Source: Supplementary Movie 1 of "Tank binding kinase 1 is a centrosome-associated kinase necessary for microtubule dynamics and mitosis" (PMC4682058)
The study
The authors ask whether TBK1 (TANK binding kinase 1), known from innate immune signalling and KRAS-driven lung cancer, has a role in cell division. They use human cell lines, lowering TBK1 with siRNA or shRNA or blocking it with the inhibitors BX795 or MRT67307.

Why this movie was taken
It is the control for two companion movies of inhibitor-treated cells. It shows H460 human non-small cell lung cancer cells without inhibitor, kept at 37 °C and 5% CO2. There is one panel of transmitted light in greyscale, described as phase contrast (20x, 0.5 NA objective); there is no fluorescent marker, so no structure is specifically labelled. Images were taken every 5 min for 48 h, and the file is a shorter representative clip of 96 frames. Which part of the 48 h it covers, and whether every captured image was kept, is not stated. No clock, label or scale bar is visible in the first and last frames.

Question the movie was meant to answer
How do untreated H460 cells behave over time, in particular with respect to cell division, as a reference for inhibitor-treated cells?

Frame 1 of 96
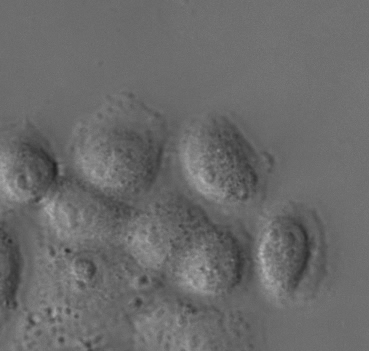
H460 cells are lung carcinoma cells that grow as adherent, epithelial-like islands, and here they sit at the edge of one, with open substrate beyond. They carry an activating KRAS Q61H mutation, known from other work (PMC4253405), so growth signalling keeps driving them through the cell cycle. A cell entering mitosis normally loosens its adhesions, and cortical actomyosin and osmotic pressure round it up, giving the spindle room to align the chromosomes. At anaphase the chromatids separate, an actomyosin ring cleaves the cell, and the daughters flatten again. In other work untreated H460 cells take about 40 minutes from rounding to separation (PMC6274318) and a population doubles in about 18 hours (PMC7786180). The study asks whether TBK1 supports that sequence; these uninhibited cells give the baseline.

No cell shows a clear metaphase plate or cleavage furrow now, so most are probably in interphase. Several cells at the border are thick and domed, yet the upper and outermost ones keep a thin skirt of spread cytoplasm, which argues against full mitotic rounding. The compact cell at the left border contains small round bodies, probably nucleoli, so it too is probably in interphase despite its shape. Interior cells spread flatter and overlap, with granules that are probably vesicles or lipid droplets. Contrast comes only from thickness and refractive index, so chromosomes and spindles must be inferred from shape and texture.

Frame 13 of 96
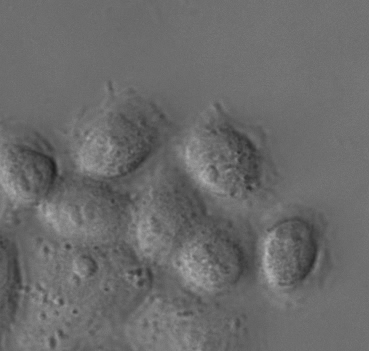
The cells stay in interphase over this interval, about an hour if no captured images were dropped, and they spend it remodelling their edges. No cell cleaves. The two upper border cells keep reshaping the thin skirts that face open substrate, and each now carries a short spike or fold. This is probably Arp2/3-driven ruffling with some bundled actin. The uppermost cell has also drawn its thick body in, exposing thinner cytoplasm between it and the interior cells, which suggests local contraction rather than mitotic rounding because its skirt remains.

The compact cell at the left border keeps its nucleolus-like bodies, so its domed shape alone is no sign of mitosis. The outermost right cell shifts back and forth between a narrower and a fuller oval with no lasting gain in size, and it keeps its skirt, so this is probably edge remodelling rather than rounding. In the flat interior cell, granules shift and gather near a neighbour's border, probably vesicles under motor-driven transport, while one round body stays put, perhaps a nucleolus or a vacuole.

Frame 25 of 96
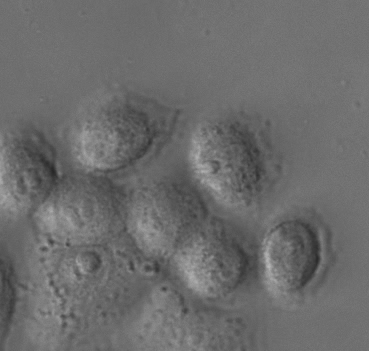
The cells remain in interphase, and the flat interior cell now gives the best evidence for it. A smooth oval outline has become visible around its persistent round body, and granules mostly lie outside that outline. This fits a nucleus with one large nucleolus and makes the earlier vacuole alternative less likely. Nucleoli normally disassemble as mitosis begins, so this cell is probably not near division. Its granules bunch against the neighbour's border and then loosen, as expected of vesicles moving back and forth on microtubules.

The border cells keep turning over their edges: both upper cells lose their earlier spikes, and the uppermost pulls its skirt into a pointed, sharp-edged extension toward its neighbour, probably new actin-driven protrusion under tension. The right-hand cell of that upper pair still shows a nucleolus-like body. The outermost right cell holds its oval shape and its skirt, and an inner oval outline, probably its nuclear envelope, is visible, so it too is still in interphase. The left border cell broadens a little and keeps its paired nucleolus-like bodies.

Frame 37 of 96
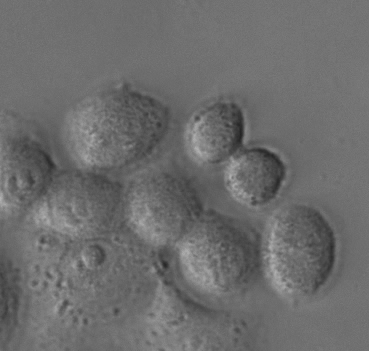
An H460 cell has now divided: the right-hand cell of the upper border pair goes through mitosis and cytokinesis in this interval. It first loses its nucleolus-like body, then its skirt retracts and it swells into a rounder dome with granules pushed outward, as when CDK1 drives nuclear disassembly and rounding and the spindle excludes organelles. It is whole in one image, a dumbbell in the next and two cells in the one after, so the furrow closes within about 10 minutes. The two equal, smooth daughters stay joined at a narrow contact, probably a midbody bridge. Equal size suggests a centrally placed bipolar spindle, though chromosomes cannot be followed. Nucleolar loss to furrowing takes about 30 minutes if no images were dropped, close to the roughly 40 minutes from rounding to separation reported for H460 cells (PMC6274318). The daughters remain round, so respreading has barely begun.

Two neighbours follow. The outermost right cell keeps its inner oval outline until near the end of the interval, then loses it, widens and draws in its skirt, so it has probably just passed nuclear envelope breakdown. The uppermost cell swells too and its pointed extension shrinks to a blunt edge, so it is probably also in mitosis, although neither has furrowed.

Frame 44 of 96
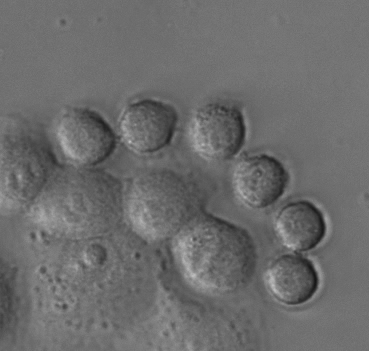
Two more H460 cells have now divided, the uppermost and the outermost right. A band forms across the middle of the uppermost cell just before it splits, and the right cell already had a fainter one. Each lies where the cell then cleaves, so they are probably metaphase plates or separating chromatids, with the spindle setting the furrow between the poles. Both bands have gone one image before cleavage, as expected once chromatids part. Both cells are then whole in one image and already two in the next, so each cleaves within about 5 minutes if no images were dropped, fitting rapid RhoA-driven ring constriction. Each cell yields two similar-sized daughters, still touching at a narrow junction.

The first pair is further along: its daughters look more granular, and a small ringed body appears in the lower one, possibly a reforming nucleolus or just a vesicle. Respreading is slight. Three neighbours dividing so closely, two of them in the same 5 minutes, may be recent relatives sharing cycle timing. The interior cell beside the right pair swells and broadens, either approaching mitosis or filling vacated space.

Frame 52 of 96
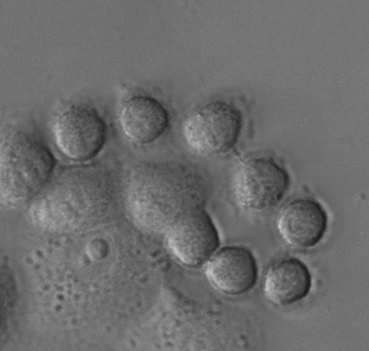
A fourth H460 cell has divided: the interior cell beside the right pair was approaching mitosis, not just filling space. It rounds up and its border sharpens, then a faint central band appears, probably chromosomes aligned or starting to separate. A furrow at mid-cell makes it a dumbbell one frame later, and in the next frame it is two daughters touching at a narrow junction. Furrowing to apparent cleavage thus takes no more than about 10 minutes if no images were dropped, and swelling to furrowing about 40 minutes. The inner daughter looks elongated, probably because its neighbour crowds it.

The earlier daughters are leaving mitosis in order. The first pair regains ragged, thin margins, probably actin-driven respreading, while a fine strand still links them, consistent with a persisting midbody bridge. The uppermost and right pairs have moved apart, though abscission cannot be confirmed. The ringed body in the first pair's lower daughter has faded, weakening its reading as a nucleolus. The flat interior cell keeps its nucleolus and stays in interphase.

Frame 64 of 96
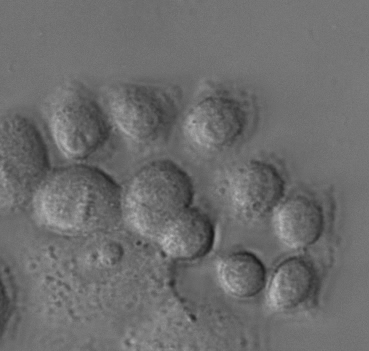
Mitosis is now spreading to the cells that had held back: three more H460 cells swell while the earlier daughters return to interphase. The cell beneath the uppermost pair loses its nuclear texture, thickens and sharpens its border, and now carries a band across its middle. This is probably a metaphase plate, lying across the cell's long axis as if the spindle runs along it. From clear swelling to band takes about 30 minutes if no images were dropped. Its neighbour also domes up, with a fainter central line, but has not furrowed. The left border cell loses both nucleolus-like bodies it had carried since the start, from one frame to the next about 20 minutes ago, and becomes broad and evenly granular, so it too has probably entered mitosis.

Respreading proceeds in order of division. The uppermost daughters flatten and extend thin margins, and the right pair regains skirts, probably through renewed actin protrusion and adhesion. The first pair's strand is no longer visible by about 100 minutes after cleavage. That is consistent with abscission but not proof; in HeLa cells the bridge microtubules are cut about 90 minutes after furrowing on average, and the membrane later (PMC10908825). The fourth pair's daughters have moved apart, opening bare substrate, beside which the flat interphase cell shows a sharper, curved edge.

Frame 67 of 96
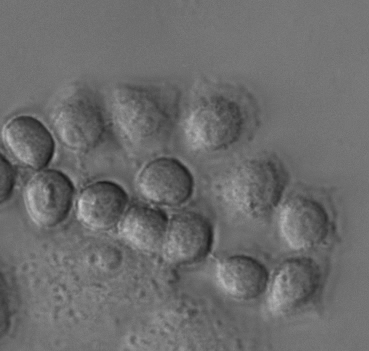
Mitosis sweeps through the rest of the border: three more H460 cells divide within two successive images. The domed neighbour splits first, its daughters parting as compact, smooth-edged spheres. The left border cell is furrowed by the same frame and then separates. The banded cell divides last: its band disappears, it stretches toward the vacated space, then becomes two similar-sized rounded daughters. One contains a dense bar parallel to the division plane, probably still-condensed chromatin.

The banded cell gives the fullest sequence here. Its band is lost, the cell lengthens across the band's plane one image later, and two daughters lie on either side of that plane in the next. This order fits a metaphase plate, then chromatid separation with spindle elongation, then cytokinesis, although anaphase chromosomes are not themselves seen. The left cell goes from broad and granular to furrowed in one frame, but it had lost its nucleoli about 30 minutes before, so it was due to divide. That matches the first cell's timing and the roughly 40 minutes from rounding to separation reported for H460 cells (PMC6274318), so the 5-minute spacing was probably kept.

A fine strand links the fourth pair's separated daughters, consistent with a midbody bridge or retraction fibre. Older daughters keep flattening, and the flat interphase cell keeps its nucleolus.

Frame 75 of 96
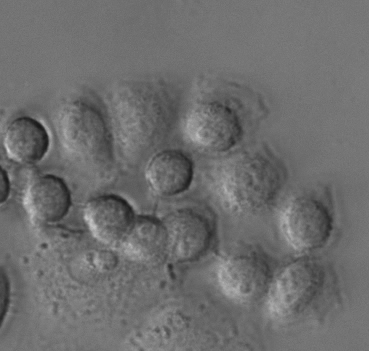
The most recent H460 daughters move from cytokinesis into early mitotic exit, and no new cleavage is visible. The dense bar in one daughter is lost within a frame or two, consistent with chromatin decondensing and a nucleus reforming, although cell rotation could also hide it. The newborn daughters remain compact but become more granular, probably as organelles re-enter space the spindle occupied. Fine strands now link the banded cell's daughters, and another runs down from the domed neighbour's upper daughter, probably toward its sister. These could be midbody bridges or retraction fibres, so abscission remains unproven. A further cell, only partly in view beyond the flat interphase cell at the left border, loses its soft margin and draws up a steep, sharp rim, so it may be in mitosis too.

Older daughters spread further: one of the uppermost group elongates and its neighbour flattens until its border is hard to see. The upper right daughter keeps a thick body while extending a broad, ruffled margin, as expected if actin-driven protrusion restores adhesion before the body flattens. The flat interphase cell keeps its nucleolus and nuclear outline, and develops a dark fold along the edge beneath the new daughters, probably a membrane ruffle.

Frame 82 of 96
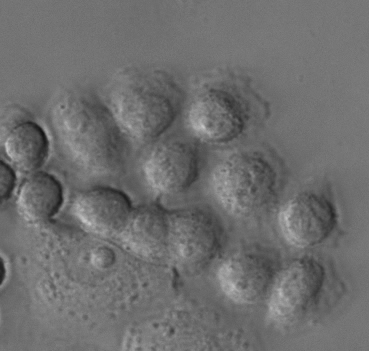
The partly visible cell at the left border, beyond the flat interphase cell, has probably divided: its single steep rim is replaced within one image by two separate rounded edges with a gap between them. Most of it lies out of view, so this eighth division cannot be confirmed.

The other recent daughters begin to respread, but unevenly. The domed neighbour's upper daughter leads: its hard spherical edge softens, it broadens, and faint curved outlines appear inside, probably a reforming nucleus. This fits falling CDK1 activity, with cortical tension relaxing and adhesions rebuilding. The left-hand daughters stay compact, although a thin veil now lies beside one of them. Their mothers cleaved within about 5 to 10 minutes of each other, so birth order alone hardly explains the lag; local adhesion or crowding may. One of the banded cell's daughters stretches toward its sister.

The strand below the upper daughter persists while its cell flattens, and shortens as the gap closes. A midbody bridge is now the likelier reading, since abscission lags furrowing by an hour or more in HeLa cells (PMC10908825), but a retraction fibre remains possible.

The two lower neighbours press together along a nearly straight border, probably rebuilding cell–cell adhesion. One uppermost daughter regains a distinct thick body inside its skirt, so flattening is not one-way. The flat cell's nucleolus persists.

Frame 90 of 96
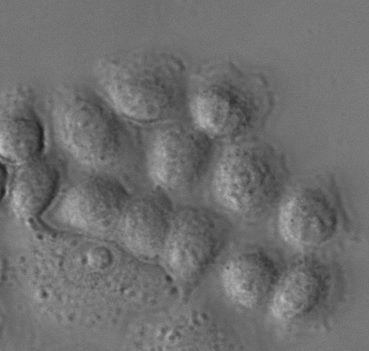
The late-born daughters are now giving up their mitotic shape, and no new H460 cell rounds up or divides. The sphere at the flat interphase cell's upper edge draws out into a teardrop with a tapered foot, while the oval cell beside it loses its hard rim, thins and reaches toward it. This probably reflects falling cortical tension as integrin adhesions and actin protrusions rebuild. The daughter nearest the left border lags: its body stays domed while a ragged skirt grows outward from it. A fine link appears intermittently between the teardrop and its neighbour, too faint to identify as a midbody bridge.

Among older daughters, one uppermost cell broadens toward open substrate, gains a sharp lower margin and shows a small round body, possibly a reforming nucleolus. The lower right daughters remain domed with ruffled skirts, much like the border cells before division, so full flattening is probably not their normal interphase endpoint. The flat cell keeps its nucleolus and has not joined the mitotic wave.

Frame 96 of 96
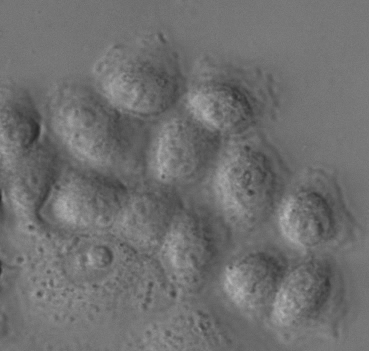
The H460 island continues its return to interphase, with no new rounding or cleavage. The teardrop-shaped daughter changes most: its steep outline softens, its pointed foot broadens and its body thins into the surrounding sheet, as expected when cortical tension falls and new adhesions hold. The daughter above it still keeps one steep edge, so recovery is uneven. As these cells spread, the dark fold along the flat cell's edge fades, probably because a ruffle relaxes or the neighbours settle over it.

On the open side, the outermost right daughter extends a wider veil around a still-domed body, and the uppermost cell pushes its margin outward. The uppermost cell's small round body is no longer evident, which weakens my nucleolus reading. The flat cell keeps its nucleolus and never divides here.

As a baseline, seven cells visibly rounded, cleaved into two daughters and began respreading, and an eighth, mostly out of view, probably did so too. Where the loss of nuclear structure or first swelling could be timed, furrowing followed in about 30 to 40 minutes, without prolonged mitotic arrest or obvious cytokinesis failure. Chromosome segregation and completed abscission remain untested without labels.

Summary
H460 cells divide by dismantling the nucleus, rounding up, cleaving in two and then rebuilding adhesions. Times assume one frame per 5 min. The file does not state this, but it fits: loss of nuclear structure or first swelling precedes furrowing by about 30–40 min in the four cells where it can be timed, close to the 40 min from rounding to separation reported for untreated H460 cells (PMC6274318). For about the first 2 h (frames 1–25), cells stay in interphase and remodel their edges. The first cell cleaves at about 2.8 h (frames 34–35), two more together at 3.3 h (frame 41), a fourth at 4.1 h (frames 49–50), and three in a burst at about 5.4–5.5 h (frames 66–67). An eighth, mostly outside the field, probably divides at about 6.3 h (frame 77). Where it can be followed, the parent cell loses its nucleolus or nuclear outline, retracts its skirt and swells, and some show a central band, probably chromosomes, that vanishes just before cleavage. Furrowing to apparent cleavage takes 10 min or less, often under 5 min. The daughters then roughen, regain skirts and partly flatten by 7.9 h (frame 96), probably as cortical tension falls and integrin adhesions return.

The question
Untreated H460 cells enter mitosis, cleave into two and return toward interphase. Seven cells do this in full view, each giving two similar-sized daughters, and none visibly arrests while rounded, fuses back, blebs apart or dies. Frame 37 shows the first daughters beside cells that have begun to swell. Frame 64 shows a banded cell among respreading daughters, frame 75 the late round daughters, and frame 96 their respreading. Against this reference the companion clips differ: two BX795-treated cells each split into three bodies, and an MRT67307-treated cell rounds, becomes lobed and then respreads as one cell. The movie answers the question partly. It gives a clear picture of normal shape changes and successful cleavage. Without labels it cannot show spindle accuracy, chromosome segregation or completed abscission, and a selected clip of one island gives no reliable division rate. It says nothing by itself about TBK1.

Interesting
First, seven neighbours divide within about 2.8 h, although H460 populations double in about 18 h (PMC7786180), so ten unsynchronised cells should give only about one division in that time. They could be relatives sharing cycle timing, or share local cues. The clustering is clear; its cause is uncertain, and clip selection could exaggerate it. Lineage tracking with a FUCCI reporter would compare relatives with unrelated neighbours.

Second, the flat cell keeps its nuclear outline and large nucleolus throughout and never divides. It could be quiescent, senescent, polyploid or simply at another cycle stage. I am confident it stays in interphase, but not why. EdU, Ki-67, p21 and DNA-content staining after imaging would separate these.

Third, border daughters extend ruffled skirts mainly toward open substrate while their bodies remain domed (frames 64–96). Neighbour contact may suppress protrusion and leave Rac–Arp2/3 activity on the free side. The bias is fairly clear, the mechanism a guess. Lifeact and Rac reporters, Arp2/3 inhibition, and comparison with isolated daughters would test it.

